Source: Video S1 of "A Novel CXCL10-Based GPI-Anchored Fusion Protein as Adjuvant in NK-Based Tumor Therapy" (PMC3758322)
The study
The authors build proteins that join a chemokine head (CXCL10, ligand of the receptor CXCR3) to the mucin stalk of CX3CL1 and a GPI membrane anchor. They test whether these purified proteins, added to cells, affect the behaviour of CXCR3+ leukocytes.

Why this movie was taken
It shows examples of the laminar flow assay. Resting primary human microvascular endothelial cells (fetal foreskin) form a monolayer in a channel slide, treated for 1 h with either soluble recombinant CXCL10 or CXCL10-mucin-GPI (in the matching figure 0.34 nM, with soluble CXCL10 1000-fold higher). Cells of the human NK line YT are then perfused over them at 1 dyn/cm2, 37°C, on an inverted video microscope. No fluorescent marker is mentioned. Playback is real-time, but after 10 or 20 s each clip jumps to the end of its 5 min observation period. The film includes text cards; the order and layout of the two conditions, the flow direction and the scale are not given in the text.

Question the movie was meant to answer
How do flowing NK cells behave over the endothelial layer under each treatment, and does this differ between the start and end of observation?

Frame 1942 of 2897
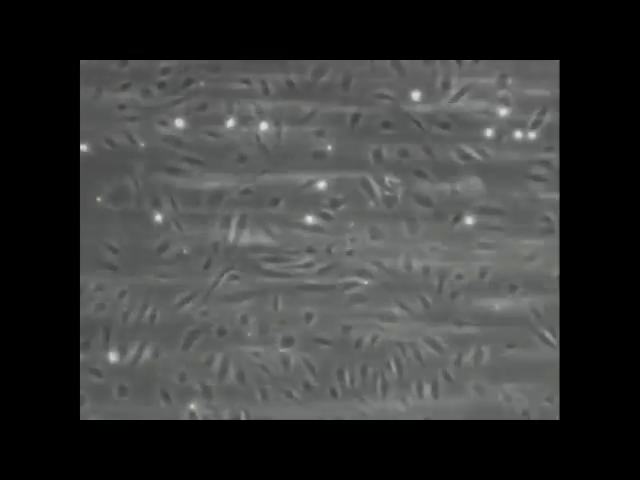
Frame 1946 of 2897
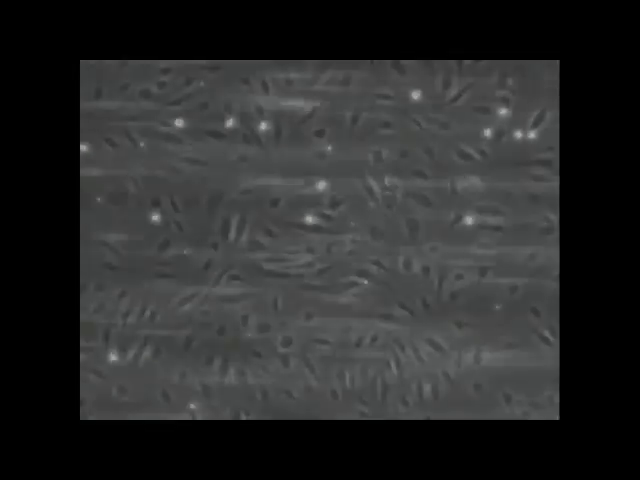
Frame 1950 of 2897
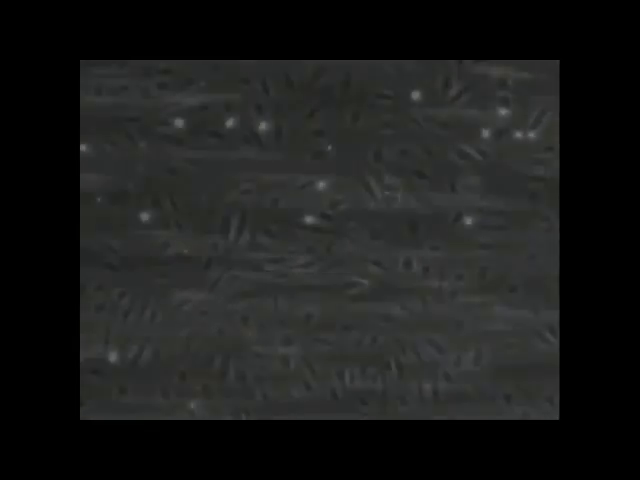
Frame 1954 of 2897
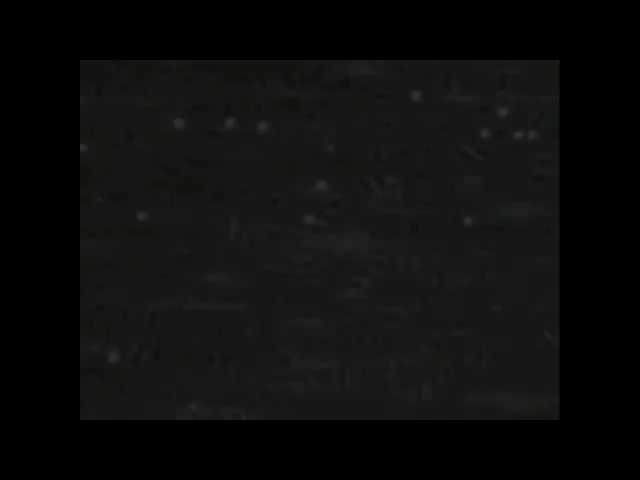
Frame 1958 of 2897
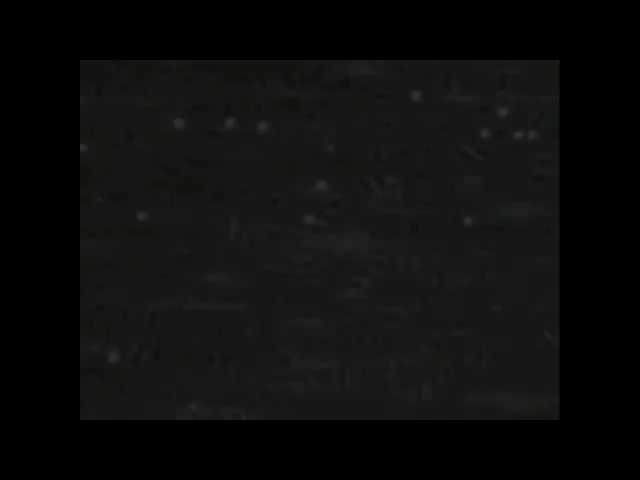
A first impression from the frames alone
Late clusters form where the first few YT cells had been captured. Seen: a small fixed bright particle and the endothelial nuclei keep their places across the cut, so early and late positions can be compared directly, although the notes treated the cut as unbridgeable. All four obvious late groups lie on or within a few cell diameters of an early captured cell. The group at the upstream edge includes a doublet almost exactly where the early pair lay, shifted slightly downstream. The large clump lies at and just downstream of the fixed single cell. A third group lies by the early row near the downstream edge. The fourth, a crowded string in the lower downstream corner, surrounds the lone large cell, which had been the only captured cell in that half. Known: captured leukocytes can capture others in several systems. Inference: the first arrests may seed the later pattern, so the final count would include secondary capture as well as direct capture by the fusion protein. Alternatively, the same endothelial patches may stay stickier throughout. Positions were judged by eye from contact sheets.

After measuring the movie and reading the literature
Some NK cells attach beside ones already caught
In one recording, NK cells present after five minutes lie closer to the first caught cells than flow lanes predict, and 5 of 18 new attachments were first seen just downstream of an adherent cell, but the movie cannot tell cell-cell help from a patchy sticky coating.

The tests that would settle this finding could not be run: the tagged protein is not imaged in this field, the minutes between excerpts are missing, and the event list was not blind. The cause of the pattern is therefore untested.

The pattern itself is there in a weaker form. The two excerpts register within a pixel. After removing one possible same individual per early cell, 15 of 48 late cells lie within 24 px (two cell diameters) of one of 14 early cells, against 7.0 expected along the same flow lines and 7.5-8.2 when early positions are shifted by only 25-60 px. The excess is gone by 50 px. The first reader overstated it: five late pairs lie over 40 px from any early cell, some early cells gathered nothing, and many of the seeds were still rolling.

Capture events speak more directly. In 5 of 18 onsets the new cell first appears 6-20 px downstream of an adherent cell, against 1.35 expected, and the result holds when any one event is dropped. Two follow a fast streak that reaches the adherent cell; bright area shows arrival in four. But the evidence is thin. Ignoring direction gives p=0.06, the downstream-upstream contrast is 4 to 0 (p=0.06), the early excerpt alone gives p=0.09, and late neighbours are 9 downstream to 5 upstream. Two of the five rolled away. In Video S2, neither of two rolling cells that touched an adherent cell arrested there.

The paper's Fig 3B shows bright label on some endothelial cells and weak on others. Patches about the size of an endothelial cell could draw early and late cells to one place with no cell-cell effect. I judge patches and contact both likely contributors, with neither shown.

The source paper reports cells per area, rolling or tight, in Figs 4 and 5, and does not discuss position or secondary capture in the passages read or the supplementary methods. The nearest opened paper describes tumour cells captured downstream of an adherent neutrophil; leukocyte secondary tethering is reviewed elsewhere. What remains new is a possible instance in an NK line on this engineered surface, in a single recording. A useful test would film the full five minutes at full frame rate, with labelled protein, at low and high cell density.

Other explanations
1. Persistent sticky patches (about 0.7 as a contributor). FOR: Fig 3B shows bright label on some endothelial cells and weak on others; five late pairs formed away from early cells; the 24 px scale of the excess is about that of an endothelial cell in the images (inference). AGAINST: would give upstream as well as downstream onsets; the data lean against that but do not exclude it.
2. Uneven cell supply by lane (about 0.1 as sole cause). FOR: 26 of 59 late cells in the top 25% of the field. AGAINST: the excess survives nulls that keep lanes; early transient brightness is nearly uniform across y.
3. Same individuals counted twice (about 0.1). FOR: 11 of 14 early cells have a possible late counterpart. AGAINST: excess survives matched removal.
4. Rolling cells held up by arrested ones (about 0.4 as a contributor). FOR: rolling is common, S2 delays. AGAINST: both S2 cells slipped past; f2011 and f2271 follow fast streaks.
5. Preformed clumps arriving (about 0.3 for the largest clump). Its formation falls in the cut; one cell was seen to join at f2071.
6. Splice, drift or display artefact (under 0.03): excluded by registration.

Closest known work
Nearest: PMC3281875 (opened, passages): moving tumour cells tend to be captured by an adherent neutrophil on its downstream side; linked there to contact time and reduced drag. Same: geometry. Differs: tumour cell on neutrophil. Left as new: only the possible occurrence in an NK line on chemokine-mucin-GPI endothelium, as 5 of 18 onsets in one recording.
PMC6527602 (opened, passages): review of L-selectin/PSGL-1 secondary tethering between bystander and adherent leukocytes. Same: the concept. Differs: selectin-based, other leukocytes; YT expression not checked.
PMC4265755 (not opened, abstract only): roles of the CX3CL1 stalk in adhesion.
PMC3758322: source. Ten searches gave no paper on secondary capture of NK or YT cells on such a surface.

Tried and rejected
Measurements that went against the reading: direction-blind onset window 5 vs 2.43, p=0.06, and falling to p=0.25 with a wide lane; narrower symmetric window 4 vs 1.88, p=0.10; sign test p=0.06; early excerpt p=0.09; only stayers p=0.10; late near-cell direction 9 vs 5; late-late pairs at 20-40 px 50 vs 47 expected; S2 0 of 2. A first spatial test, removing possible same individuals only in the observed data, was mostly not significant; the null was then changed to repeat the removal, which is fairer but was chosen after seeing the first result.
Uniform xy nulls gave smaller p values but ignore lanes, so are not used. The late list in checks contained one misplaced cell (368,131), removed in checks. The automatic onset detector misses births next to adherent cells and splits tracks, so the 18 events were curated, not blind. Transient brightness differs between clips, but contrast differs too.

